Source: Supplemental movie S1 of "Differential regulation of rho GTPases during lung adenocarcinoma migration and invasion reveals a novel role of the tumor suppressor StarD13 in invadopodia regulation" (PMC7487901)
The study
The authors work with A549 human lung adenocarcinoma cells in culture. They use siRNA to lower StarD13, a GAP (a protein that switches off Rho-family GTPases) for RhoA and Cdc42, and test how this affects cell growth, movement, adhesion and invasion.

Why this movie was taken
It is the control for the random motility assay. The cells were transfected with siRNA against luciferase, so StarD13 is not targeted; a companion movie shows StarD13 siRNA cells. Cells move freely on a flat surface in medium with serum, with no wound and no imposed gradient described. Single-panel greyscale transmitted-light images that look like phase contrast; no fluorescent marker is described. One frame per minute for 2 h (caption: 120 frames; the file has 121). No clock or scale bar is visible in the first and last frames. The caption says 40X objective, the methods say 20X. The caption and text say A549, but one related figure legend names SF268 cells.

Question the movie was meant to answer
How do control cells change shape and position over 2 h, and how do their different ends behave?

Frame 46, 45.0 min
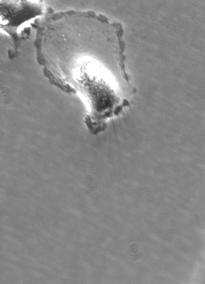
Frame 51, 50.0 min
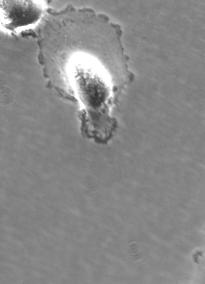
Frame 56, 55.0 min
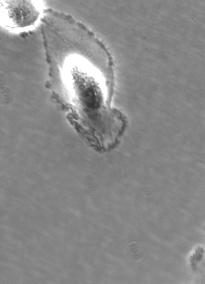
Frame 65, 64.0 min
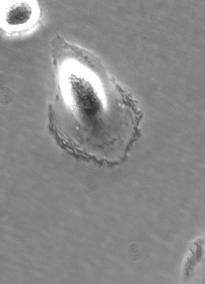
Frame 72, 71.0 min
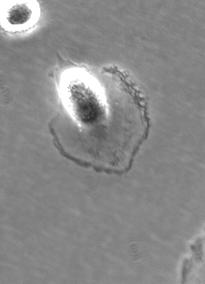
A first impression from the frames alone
New rear fronts start beside old retraction fibres and grow over ground the cell had already occupied. Seen: the 40-45 min lobe arises close to where dark nodes and fine strands marked the retracting flank at 24-30 min. The 98 min lobe arises beside the fibres left by the rear margin at 91-97 min. Both spread over areas the cell covered earlier, and faint lines cross the later fan at 113-116 min. Known: retraction leaves membrane and adhesion material, and other cell types can be guided by their own deposited footprint. Inference: repeated polarity swaps may be partly path memory, with leftover adhesions or matrix acting as ready footholds, rather than random front choice. This could help explain why an unguided cell ends so near its start. Counter-evidence: after about 70 min the main lamella also spreads on ground not previously covered, and there are only two clear rear-lobe events.

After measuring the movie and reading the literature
New cell edges regrow over ground recently left
In one film of one lung cancer cell, two of two new rear flaps grew over ground the cell had recently left, but counts of all new flaps came out close to what the cell's shape and position predict, so there is no clear sign that it follows its own trail.

The needed tests of path memory, namely many control cells, labelled adhesions or matrix, and erased footprints, cannot be run on this material. What follows rests on one cell and two events.

The growth the first reader saw is real. A lobe buds from the left rear flank at 42-43 min and becomes a broad front. Another buds at 98 min on the upper rear, fans out by 113 min and collapses by 120 min. In both, all early growth was over ground the cell had occupied before.

That has little force alone, because a rear edge borders ground just left. With 72% and 47% of the ring round the cell already visited, two of two is expected about a third of the time. Over 25-105 min, 29 of 44 gained patches were mostly on visited ground against 28.7 expected. Other settings gave 34 of 50 against 32.0, and one gave an excess, 49 of 65 against 42.2; after 61 min 17 of 30 against 16.8. A margin test showed preference for visited ground before 60 min, when a neighbour touched the cell, and none after. A weak preference could be missed.

Some measurements favour memory. Ground last covered more than 25 min earlier was re-covered more often than never-visited ground, 0.63 against 0.40 after 60 min, though a front returning over an old area would do this too. Patches on visited ground survived slightly better. Others oppose it: the rear fan kept only 1-2% of its area at 120 min, the main front about 70% of its mostly unvisited gain.

The fibre link is untested. Strands are visible, and texture at the lobe sites is at the 73rd and 78th percentile of the rear margin, but the same measure missed the plainest tail fibres. The dark nodes move with the cell edge.

I also tested my own first account, rebound after retraction. The second lobe follows a retraction, but the first precedes tail release, and freshly vacated ground is seldom re-covered within 5 min. So geometry accounts for the visited-ground pattern; what triggers each lobe is unknown, with Rac/Rho switching a reasonable inference.

The paper uses this movie for speed and tail detachment and shows neither lobe in the figures opened. The companion movie cannot test the idea. Footprint memory is established elsewhere with proper controls, and integrin-bearing retraction fibres are described. This cell adds no clear evidence for either role here.

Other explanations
1. Footprint or path memory contributes (about 15%). FOR: 2 of 2 lobes on visited ground; strands present; old visited ground re-covered more than never-visited; 3-min advance test at 25-60 min 0.284 against 0.067, outside a contour-rotation null, likewise at 5 min (0.425 against 0.179); patch survival 0.82 (n=29) against 0.68 (n=15); lobe-site texture somewhat high; known in other cells. AGAINST: the early window includes a touching neighbour and residual drift; over 60-120 min no effect (3 min p 0.26; 5 min -0.054, p 0.63); patch counts near expectation after 61 min; lobe 2 kept 1-2% of its area at 120 min while about 70% of the main front's mostly unvisited gain survived. Power in simulation: 63% for an 80% visited bias, 87% for 95%, so weak bias is not excluded.
2. Protrusion set off by rear retraction, one version of the best explanation (about 30%). FOR: lobe 2 timing. AGAINST: lobe 1 precedes tail release; freshly vacated ground is seldom re-covered within 5 min.
3. Autonomous Rac/Rho switching, another version (about 35%). FOR: published waves in other cells (abstract only). AGAINST: not measured here.
4. Neighbour contact or loss (about 10% for lobe 1, under 5% for lobe 2): the neighbour rounds and separates at about 55-61 min, after lobe 1 and well before lobe 2.
5. Artefact (under 3% for the lobes). Halo, codec noise and mask dropouts near 116-117 min limit fibre and survival claims.

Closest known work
Nearest opened: PMC8257581. MDCK, Caco2 and RPE1 cells; footprints bias later movement, with deposited fibronectin and laminin shown for MDCK, tested on conditioned substrates in many tracks. Same idea. Left as new here: only a suggestion that it might act within minutes at a single A549 rear lobe, which these data do not show.
PMC10920918 (opened): retraction fibres carry alphaVbeta5 integrin and break off as footprints said to give spatial memory; canonical and non-canonical adhesions interconvert. Same proposed foothold; differs in molecular labels and cell types.
PMC7617726 (opened): review of retraction fibres and migrasomes; integrin-rich remnants stay on the substrate. No test of the cell's own return.
PMC10431708 (abstract only): fibroblast tracks guide cancer cells; another cell's tracks.
PMC7380942 (abstract only): Rho-GTPase waves at leading and trailing edges.
PMC7153896 (abstract only): repeated depolarisation and repolarisation on microlanes.
PMC3341393 (abstract only): laminin-332 deposited by keratinocytes and other cell lines; A549 not checked.

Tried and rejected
First mask leaked in thin lamella and was replaced. Pooled advance test 25-120 min at 3 min (p 0.04) not kept as evidence: p 0.50 at 5 min and null after 60 min; one shared rotation per null makes p only indicative. The claim that regrowth generally follows retraction was tested and dropped. Fibre texture by sector and by percentile: uninformative, failed positive control. Patch survival favours visited ground overall but patches are not independent and the fan shows the reverse. Tests that could not be run: many control cells, labelled adhesions or matrix, wash-off or non-depositing substrate.

